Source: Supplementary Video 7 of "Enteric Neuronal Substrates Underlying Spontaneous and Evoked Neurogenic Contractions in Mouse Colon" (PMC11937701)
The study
The authors image calcium in genetically labelled cholinergic or nitrergic myenteric neurons, and track tissue movement, in unparalysed ex vivo whole mouse colon, to relate neuronal activity to spontaneous and evoked contractions.

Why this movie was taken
It shows nitrergic neurons of the middle colon of a Nos1-GCaMP6f mouse, in a recording that includes a spontaneous neurogenic contraction; no stimulus is applied. GCaMP6f (greyscale, brighter when calcium rises) is expressed in Nos1 neurons. The middle colon is split open and pinned mucosa-side down at 35-37 °C; oral is left, anal right. Widefield, 20× lens, acquired at 20 frames per second in 2-minute recordings; playback rate and scale are not given. Single panel. The caption says it is Supplementary Video 6 after motion stabilisation, so remaining tissue shifts may be incompletely corrected. The blue outline and the yellow bar with a white tick are not explained; the bar probably marks position in the recording.

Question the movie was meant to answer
How does calcium in individual nitrergic neurons behave over a recording that includes a spontaneous contraction, and do all the neurons behave alike?

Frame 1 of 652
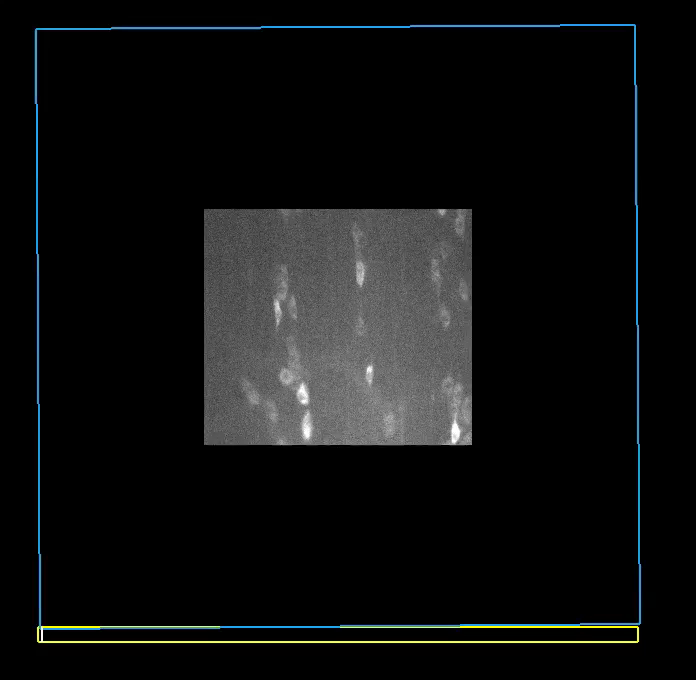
The nitrergic neurons here belong to the myenteric plexus, the nerve network between the circular and longitudinal muscle of the colon. They lie in three loose, oral-to-anal spaced rows, each running around the gut's circumference, as myenteric ganglia typically do in mouse colon. Only Nos1 neurons carry GCaMP6f, so the dark spaces probably hold unlabelled cholinergic neurons, glia and muscle.

From other work, many Nos1 neurons are inhibitory motor neurons or descending interneurons. Firing opens voltage-gated calcium channels, and calcium activates nNOS. The nitric oxide produced relaxes muscle through cGMP, opposing cholinergic excitation. Ongoing inhibitory output holds the colon quiet, so a spontaneous neurogenic contraction could involve a pause in this firing, a burst of it, or different behaviour in different neurons. Because the muscle is not paralysed, this recording can test which occurs, cell by cell.

The neurons already differ. A few somata, including a pair in the oral row and one in the anal row, are bright, while most neighbours are dim; some show a darker centre, probably the nucleus excluding the sensor. Bright cells may be firing or may simply express more GCaMP6f; one frame cannot separate these. Nothing here yet shows whether the muscle is contracting.

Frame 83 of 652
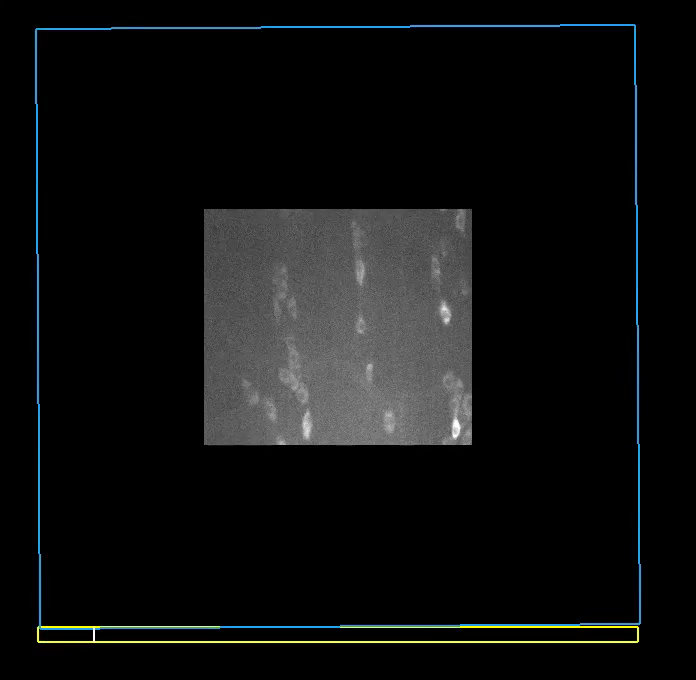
The nitrergic neurons are intermittently active, largely out of step with one another, while the tissue shows little displacement. The outermost oral neuron brightens, returns to dim, then brightens again before fading. One middle-row neuron switches on early and stays raised for much of the interval, another rises briefly later, and an anal-row neuron lights up only near the end. These are probably calcium rises from separate bursts of firing, driven by different mixes of synaptic input.

Around the middle of the interval several oral-row neurons brighten together, hinting at shared input, although a small focus change could add to this.

The upper cell of the bright oral pair has dimmed, so its initial brightness partly reflected calcium, not just expression. The bright anal-row soma stays bright, which could mean tonic firing or more sensor. Scattered activity like this could supply ongoing inhibition to the muscle, but no contraction is evident; stabilisation may hide movement.

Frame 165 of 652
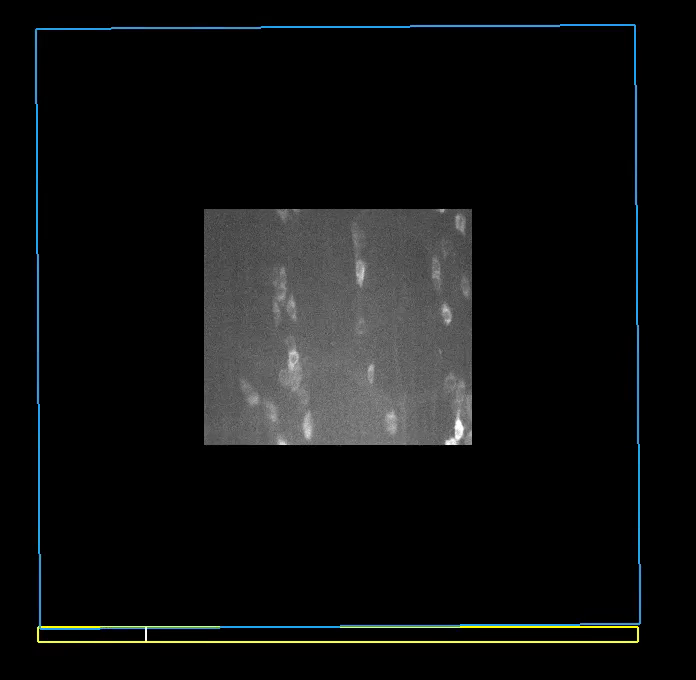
The nitrergic neurons now fire in loosely shared volleys. Four times, near frames 85, 100, 127 and 155, five to seven of fifteen neurons followed in different rows begin to rise within about five frames of one another, more than chance alignment would give. Membership changes each time. The upper oral cluster joins all four, the large lower middle-row neuron most of them, and the outermost oral neuron several.

After a brief widespread lull, the third volley recruits the outermost oral neuron and its neighbour together with the small middle-row neuron and the mid-row anal neuron, which had fallen back. Some firing is still private: one lower oral neuron switches on near frame 143 and stays raised to the end, its nucleus dark, while cells touching it stay dim.

A common input that reaches each neuron only some of the time, perhaps from interneurons, would explain rises shared across rows with changing partners. Contrast between touching cells argues against focus as the cause. From other work, ongoing nitrergic output suppresses colonic contractions (PMC6416298), and this activity could supply it. The bright anal soma stays bright throughout, so tonic firing and high expression remain unresolved. The wall moves little, so this is probably baseline.

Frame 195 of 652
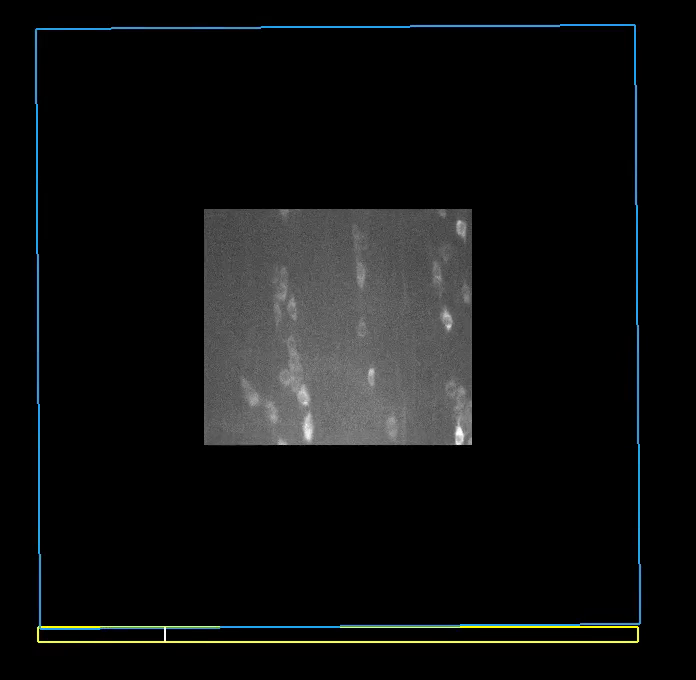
The nitrergic neurons produce another loosely shared volley, still without recruiting the whole network. The lower oral neuron that ended the last interval raised soon dims. Near frame 176 the upper oral cluster, the neuron near the lower end of the oral row, the small middle-row neuron and the larger neuron above it rise within a few frames of one another, joined by the outermost oral neuron, then subside. By the end a lower oral neuron and the one below it have brightened. Rises and falls in opposite directions in neighbouring cells are hard to explain by focus alone, and the changing partners again suggest partial sharing of a common input.

The bright anal soma dims somewhat, so its high signal probably includes calcium as well as sensor expression, although it is also shifting toward the field edge.

The anal row slides gradually along the circumference while the oral row barely moves. In the unstabilised version of this recording the plexus shifts by only a small fraction of the space between rows. That could be slight muscle tone, but it is too small to call a contraction, and no pause in firing accompanies it.

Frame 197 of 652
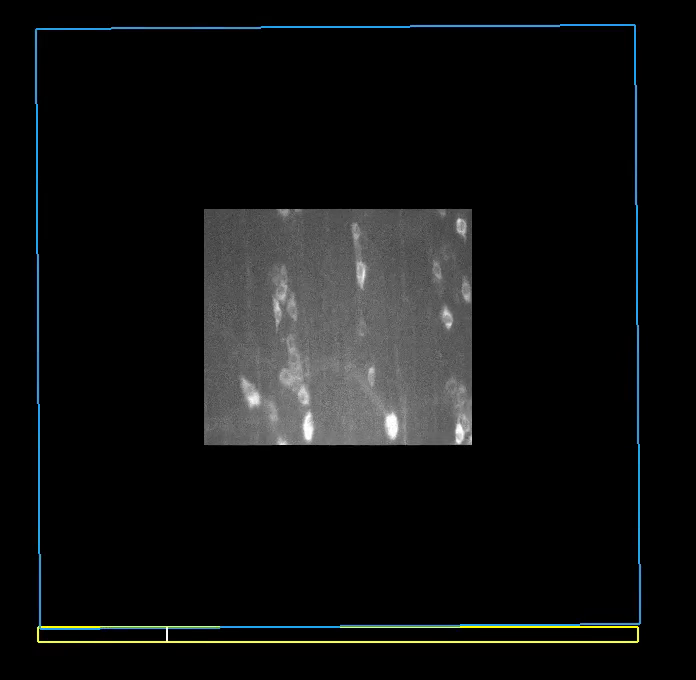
A subset of nitrergic neurons now fires abruptly and almost together, the sharpest event so far. The large neuron at the lower end of the middle row goes from among the dimmest to intensely bright by the next frame, its nucleus no longer distinguishable. The outermost oral neuron and the already active lower oral neuron also jump, and the upper middle-row pair rises more modestly. Such synchrony across separate rows probably reflects a shared volley of fast synaptic input.

A faint process also appears, running obliquely from the brightest soma toward the oral side. It is probably one of that cell's neurites filling with calcium, though passing fibres could contribute.

The small middle-row neuron and one lower oral neuron dim meanwhile, and most anal-row cells change little, so recruitment is selective. Cell edges and fine strands sharpen across the field, so a focus shift, perhaps from muscle movement, exaggerates the smaller rises but cannot explain the largest. This could be the start of contraction-related activity, but no clear contraction is visible yet.

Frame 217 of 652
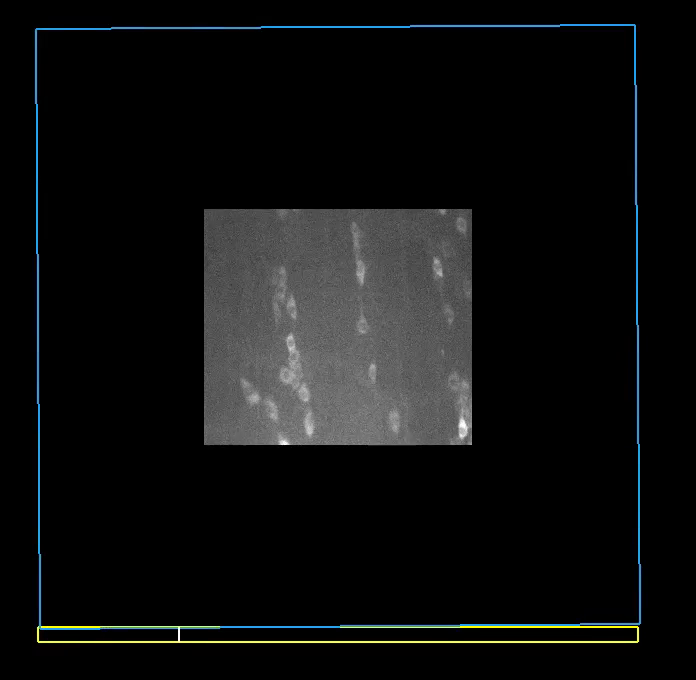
The nitrergic neurons answer the first volley with a second one about ten frames later, and the two recruit overlapping but different sets. The large middle-row neuron, dominant in the first, is already falling steeply and does not rejoin, as expected when a burst stops and calcium is cleared. Near frame 205 about nine of fifteen neurons followed rise almost together: the lower oral cluster, much of the upper cluster, the outermost oral neuron and the larger upper middle-row neuron. Some cells fire in both volleys, and the two mid-row anal neurons decline meanwhile. Closely spaced volleys in many cells suggest a strengthening common drive, probably from interneurons, on which each neuron's own excitability is superimposed.

The faint process dims and then reappears as an arc toward the lower oral cluster at the second volley, when the large soma is falling. That argues against it being only that cell's neurite; axons of other nitrergic neurons probably fire with the volley, though sharper focus contributes.

By the end the oral neurons have subsided, while a previously dim middle-row neuron and an upper anal neuron brighten. The wall moves only slightly toward the anal end, so no obvious contraction follows within this interval.

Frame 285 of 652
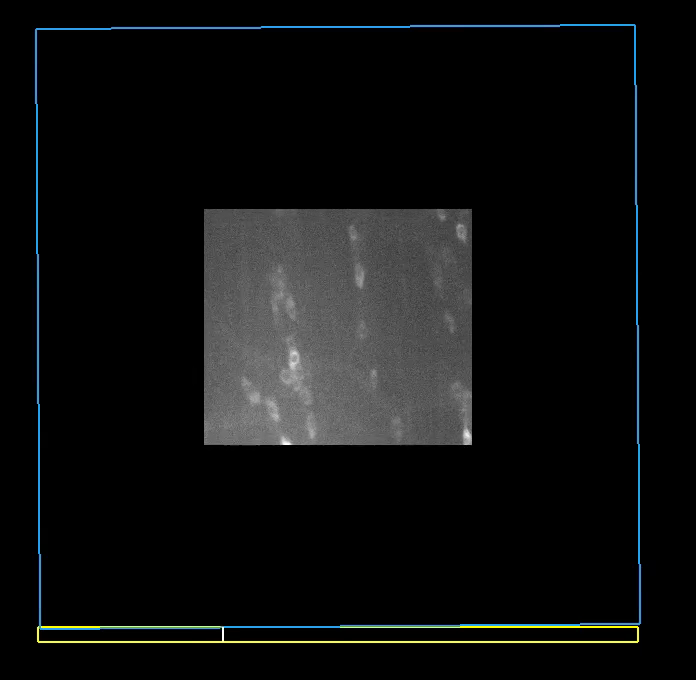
The nitrergic neurons keep firing in shared volleys while the bowel wall begins to creep toward the anus. Volleys recur about every twenty frames, near 223, 241 and 265, with five to nine of fifteen neurons followed starting together. The lower oral cluster, the outermost oral neuron and the larger upper middle-row neuron are frequent members. The round oral neuron becomes very bright around its dark nucleus after the first, and a mid-row anal neuron joins the second and outlasts most others. This repeated recruitment across rows is the clearest common drive so far. If many of these cells are inhibitory motor neurons, nitric oxide would reach the muscle in pulses.

Not all neurons keep taking part. The large middle-row neuron and the upper oral cluster stay quiet, and the small middle-row neuron drops out after about frame 230. By the end most cells have subsided, leaving one oral neuron ringed brightly. The upper oral cells blur partway through, so I do not read their fading alone as reduced firing.

In the unstabilised recording the plexus drifts analward by about half the space between rows, faster toward the end. Muscle is therefore probably becoming active, but no abrupt contraction has occurred.

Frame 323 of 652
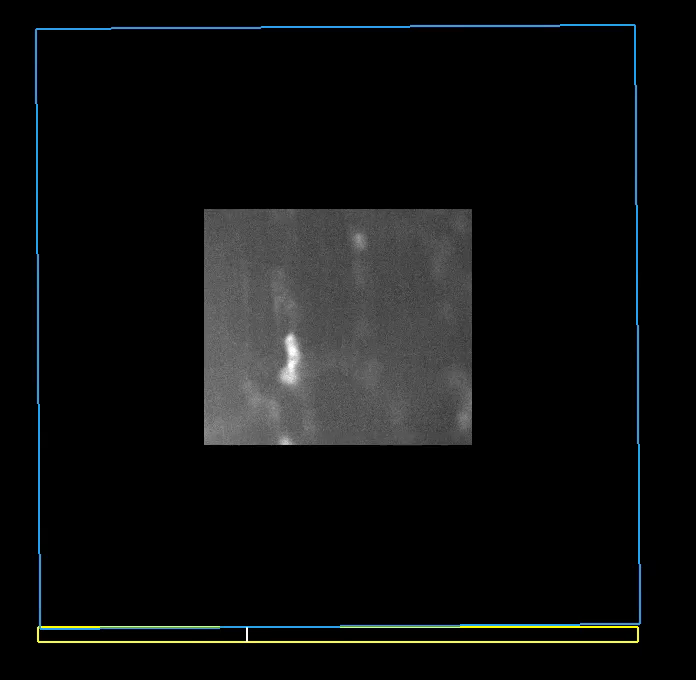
The colon wall now makes a large movement, and a few touching nitrergic neurons switch from volleys to sustained firing. At first the ringed lower oral neuron and its neighbours fade while still sharply focused. The unstabilised recording shows the plexus accelerating toward the anus, by more than the space between two rows, with a jolt around the circumference as the field blurs. Muscle is moving it along the gut and out of focus. In this study's recordings of all cell types, movement toward the distal colon goes with longitudinal muscle activity and precedes circular muscle and neuronal activity, so this is probably an early phase of the contraction; no muscle is labelled here.

Near frame 301 several oral and middle-row neurons share one brief, weak volley. From about frame 317 the ringed neuron, the cells just above and below it and the uppermost middle-row neuron rise and become the brightest in view. Defocus weakens signal, so these are real calcium rises.

The outermost oral neuron and the mid-row anal neuron had already fallen quiet before the blur, so their silence is not just defocus; for others I cannot tell yet. Movement precedes the largest rises, so stretch could drive them, as could shared synaptic input.

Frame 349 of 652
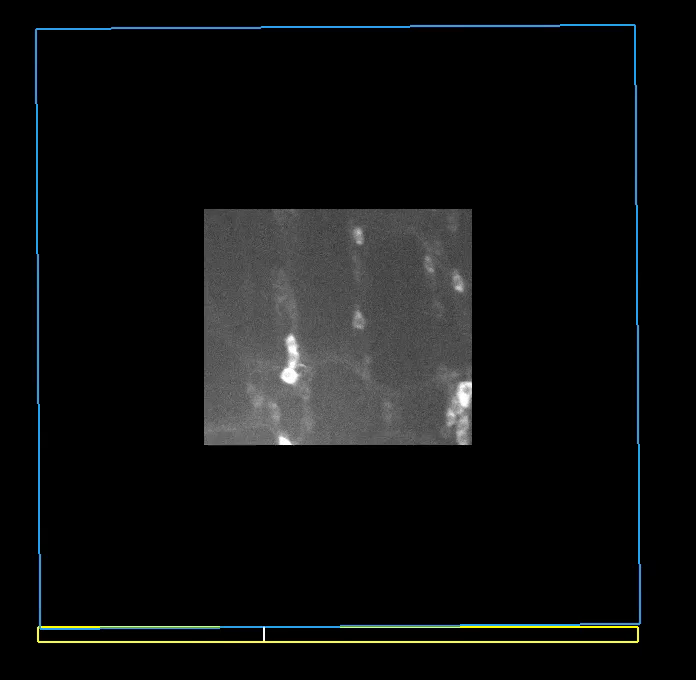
The nitrergic neurons divide into two groups as the wall reverses direction. In the unstabilised recording the plexus reaches its furthest anal position near frame 331, about two and a half row spacings from its start, then is pulled back orally and around the circumference by roughly one spacing each. This is probably the stronger phase of the contraction, not relaxation.

One group is on. The round oral neuron and the cells above it stay intensely bright around dark nuclei. The large ringed anal neuron, dim beforehand, is already intense when it comes into view near frame 333, and from about frame 341 a small round middle-row neuron and two upper anal neurons switch on.

The other group is off although the plexus is sharp again. The neuron near the lower end of the oral row, the upper oral cluster, the mid-row anal neuron and most middle-row neurons that fired before now stay dim and flat, and the outermost oral neuron manages only one transient. In earlier work, the onset of colonic motor complexes likewise silenced some nNOS neurons, thought to be inhibitory motor neurons, and activated others, thought to be interneurons (PMC4639702). Less inhibition from the silent cells could permit contraction, but these frames do not identify either class.

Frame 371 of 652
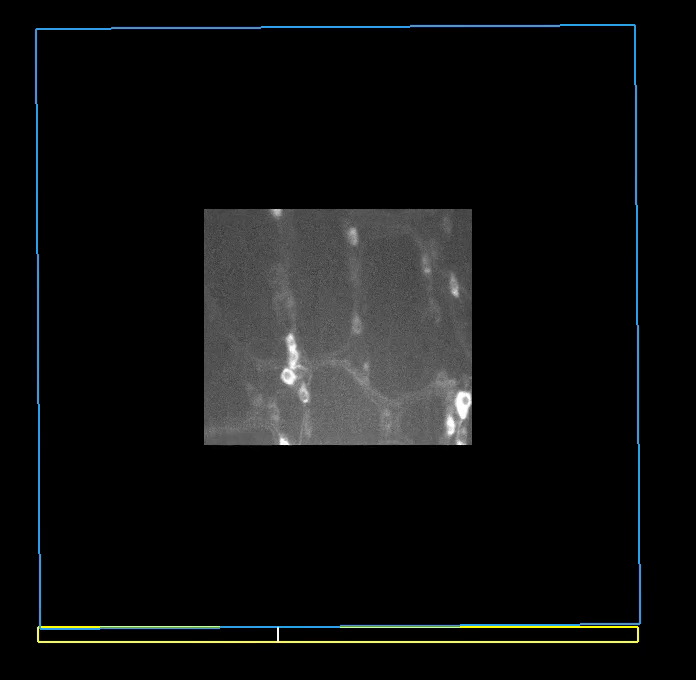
The two nitrergic groups persist while the wall finishes its oral return. A small neuron touching the round lower oral cell, dim before, brightens early and stays raised in repeated bursts. The round cell and its upper neighbours remain very bright, their dark nuclei clear. The small round middle-row neuron fades while still well focused, so its burst is probably ending. In the anal group the large ringed neuron stays intense, and the persistently bright neuron just below it is also still bright. Neurons such as the outermost oral cell, the upper oral cluster and the large lower middle-row cell stay dim in the same sharp field, so they are genuinely quiet.

The long arc sharpens into a continuous strand joining the oral cluster, the middle row and the anal ganglion. It is probably an interganglionic bundle of several nitrergic axons, a plausible route for descending signals. Better focus contributes to its appearance, so its brightening does not prove axonal firing.

In the unstabilised recording the plexus travels orally by about one row spacing and slows, while staying displaced around the circumference. The response therefore accompanies the contraction rather than merely outlasting it. Sustained firing here could be interneuronal, but that is a guess.

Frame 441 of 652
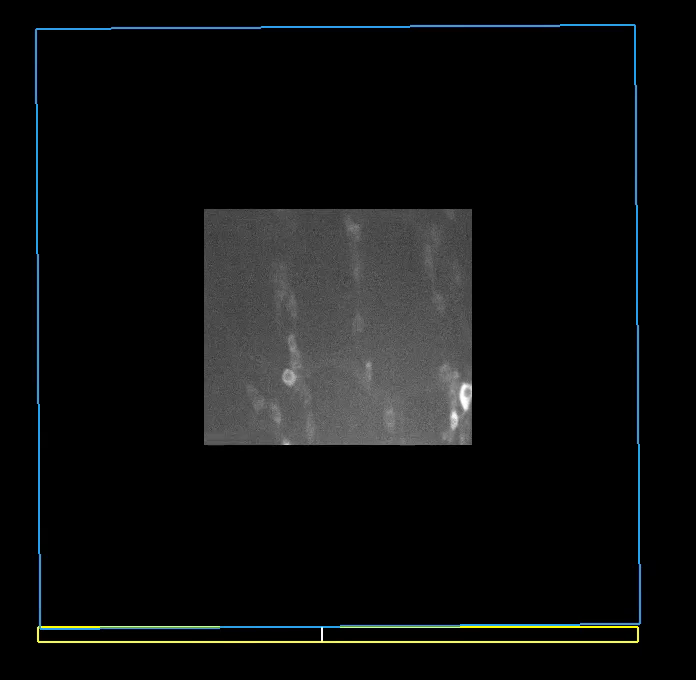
The nitrergic neurons switched on by the contraction now wind down one by one, while those silenced by it stay silent. The small neuron touching the round oral cell drops out early, and an upper oral neuron flares briefly and fades. The round cell and its upper neighbours decline gradually to modest rings, losing half their rise over roughly seventy frames, against about ten for the large middle-row neuron's earlier single transient. Calcium clearance alone cannot explain that, so firing is probably waning, perhaps as slow synaptic excitation fades.

Other neurons do not follow this decline. The uppermost middle-row pair stays raised until just before the end, and an upper anal neuron dims, brightens again, then fades. The large ringed anal neuron stays intense. It was dim before the movement, so this is a sustained calcium rise and not high expression. The outermost oral neuron, the larger upper middle-row neuron, the mid-row anal neuron and others that fired in the earlier volleys show no new transients.

The interganglionic strand nearly disappears. Its axons may be quieter, but the field also dims and softens. The unstabilised plexus shifts little now but stays displaced around the circumference, so the wall seems to hold its position without yet resuming the earlier nitrergic pattern.

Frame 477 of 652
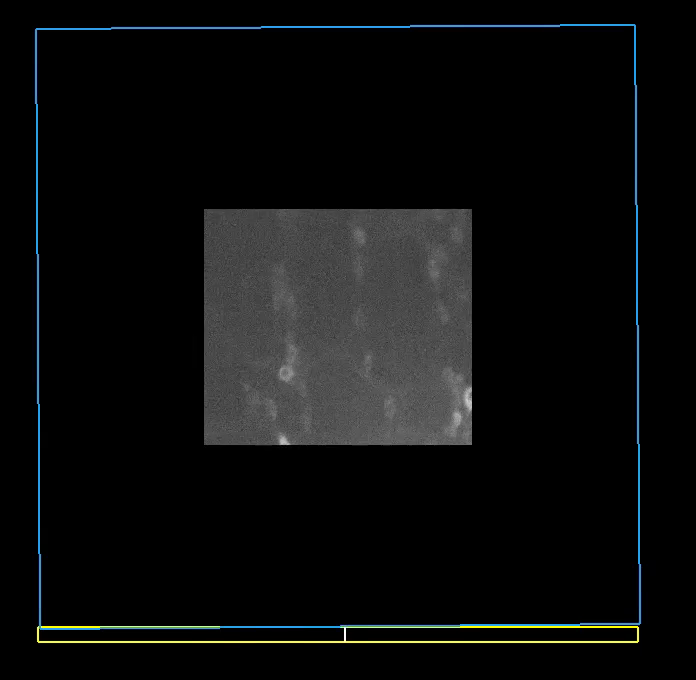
The colon wall moves again, mainly around its circumference, as the nitrergic response falls to a low level. In the unstabilised recording the plexus is carried about one row spacing around the circumference and somewhat orally. By the end, neurons in the middle row are some 7% closer together along the circumference, while the oral and anal rows spread slightly apart. That deformation fits circular muscle shortening better than simple drift, although tilt or softening focus could contribute.

The round oral neuron and its upper neighbours fade further, and the anal neuron below the large ringed one dims while still in view. The ringed neuron leaves this stabilised field, but the wider recording shows it still bright and only beginning to ease. Lower nitric oxide release from the other cells could be letting the muscle shorten, but myogenic activity or cholinergic drive, unseen here, could also be responsible. The tissue is moving away from the best-lit part of the view as well, which exaggerates the general dimming.

The uppermost middle-row neuron dips and recovers as focus softens and returns, so its firing may not have changed. The interganglionic strand reappears faintly, then is lost. The volleys seen before the main movement have not returned.

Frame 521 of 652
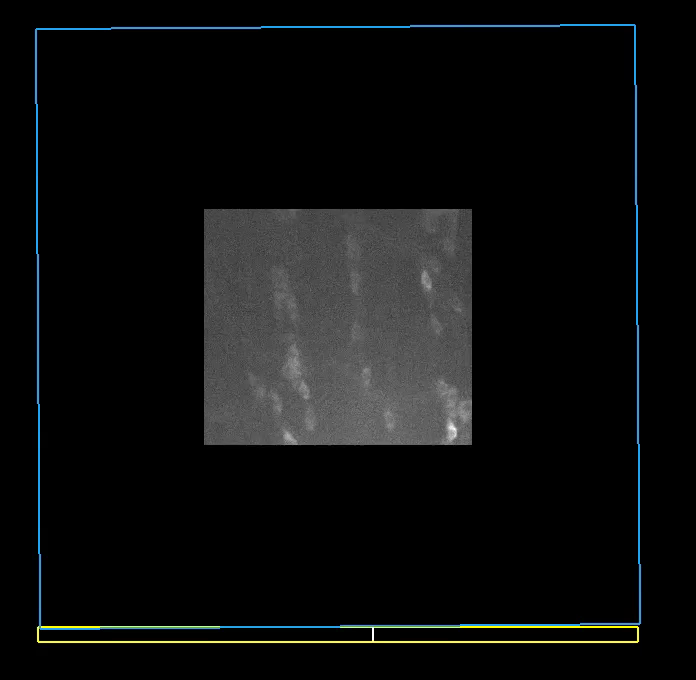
The wall swings back, and the nitrergic neurons come out of it firing in a different pattern. In the unstabilised recording the plexus reaches its extreme around the circumference near frame 485 and returns by about one row spacing, moving anally and then orally as it blurs. The middle-row neurons end about as closely spaced as they began, and the oral and anal rows draw slightly together, undoing their earlier spread. Longitudinal shortening could do this, as could tilt or a partly relaxing wall.

The large ringed anal neuron, bright through the main contraction, fades as this movement begins and is dim when focus returns, beside brighter, sharp neighbours. Its long response has therefore ended, and it was calcium rather than high expression. The round oral cell's ring does not reappear and the uppermost middle-row neuron is dim, so these contraction-activated cells have probably all switched off.

Other neurons switch on. The small neuron touching the round oral cell brightens first, then the cluster just above, then the lowest anal neuron, which had been partly dim, and an upper anal neuron. The earlier volley members, such as the outermost oral neuron and larger middle-row neuron, remain quiet. Recruitment stays selective, perhaps through stretch or shared synaptic input.

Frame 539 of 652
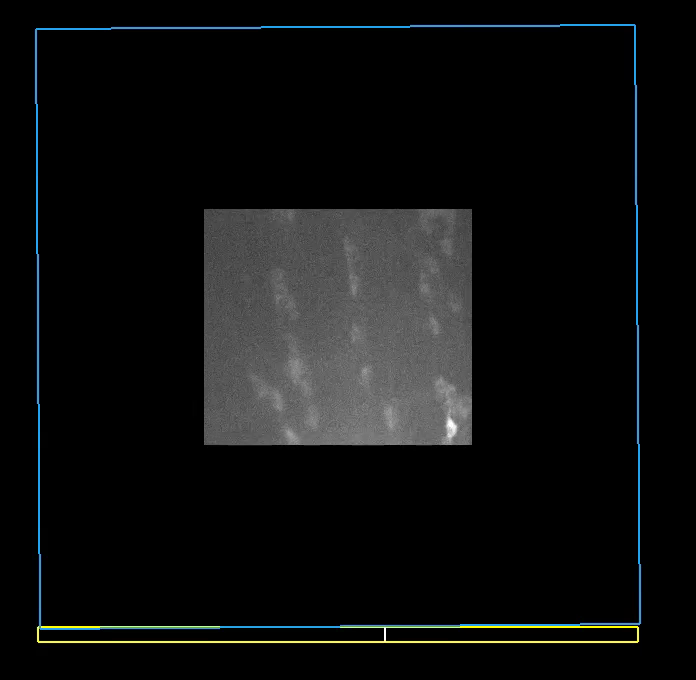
Firing set up around the return movement now breaks apart into separate time courses while the wall is still travelling. The upper anal neuron stays bright at first, then drops to its neighbours' level. The lower oral cluster fades, then flares again about midway: the small neuron touching the round cell and the cell just above it brighten together, then fade. The upper anal neuron had already dimmed by then, so a single shared drive to both groups is unlikely. The paired rise probably reflects a brief local burst of synaptic input.

The stabilised field looks nearly still, but in the unstabilised recording the plexus moves steadily around the circumference by about three quarters of a row spacing, and the middle-row neurons draw some 4% closer together. Circular shortening could produce that spacing change, though tilt could mimic it. Stretch therefore remains a possible trigger for the oral flare, although the movement has no obvious step at that moment.

The lowest anal neuron stays intense and ends slightly brighter, so sustained firing is probable. The oral cluster softens toward the end, so defocus may exaggerate its final dimming. Nitrergic output is continuing in only a few cells, and the shared volleys seen before the main movement have not returned.

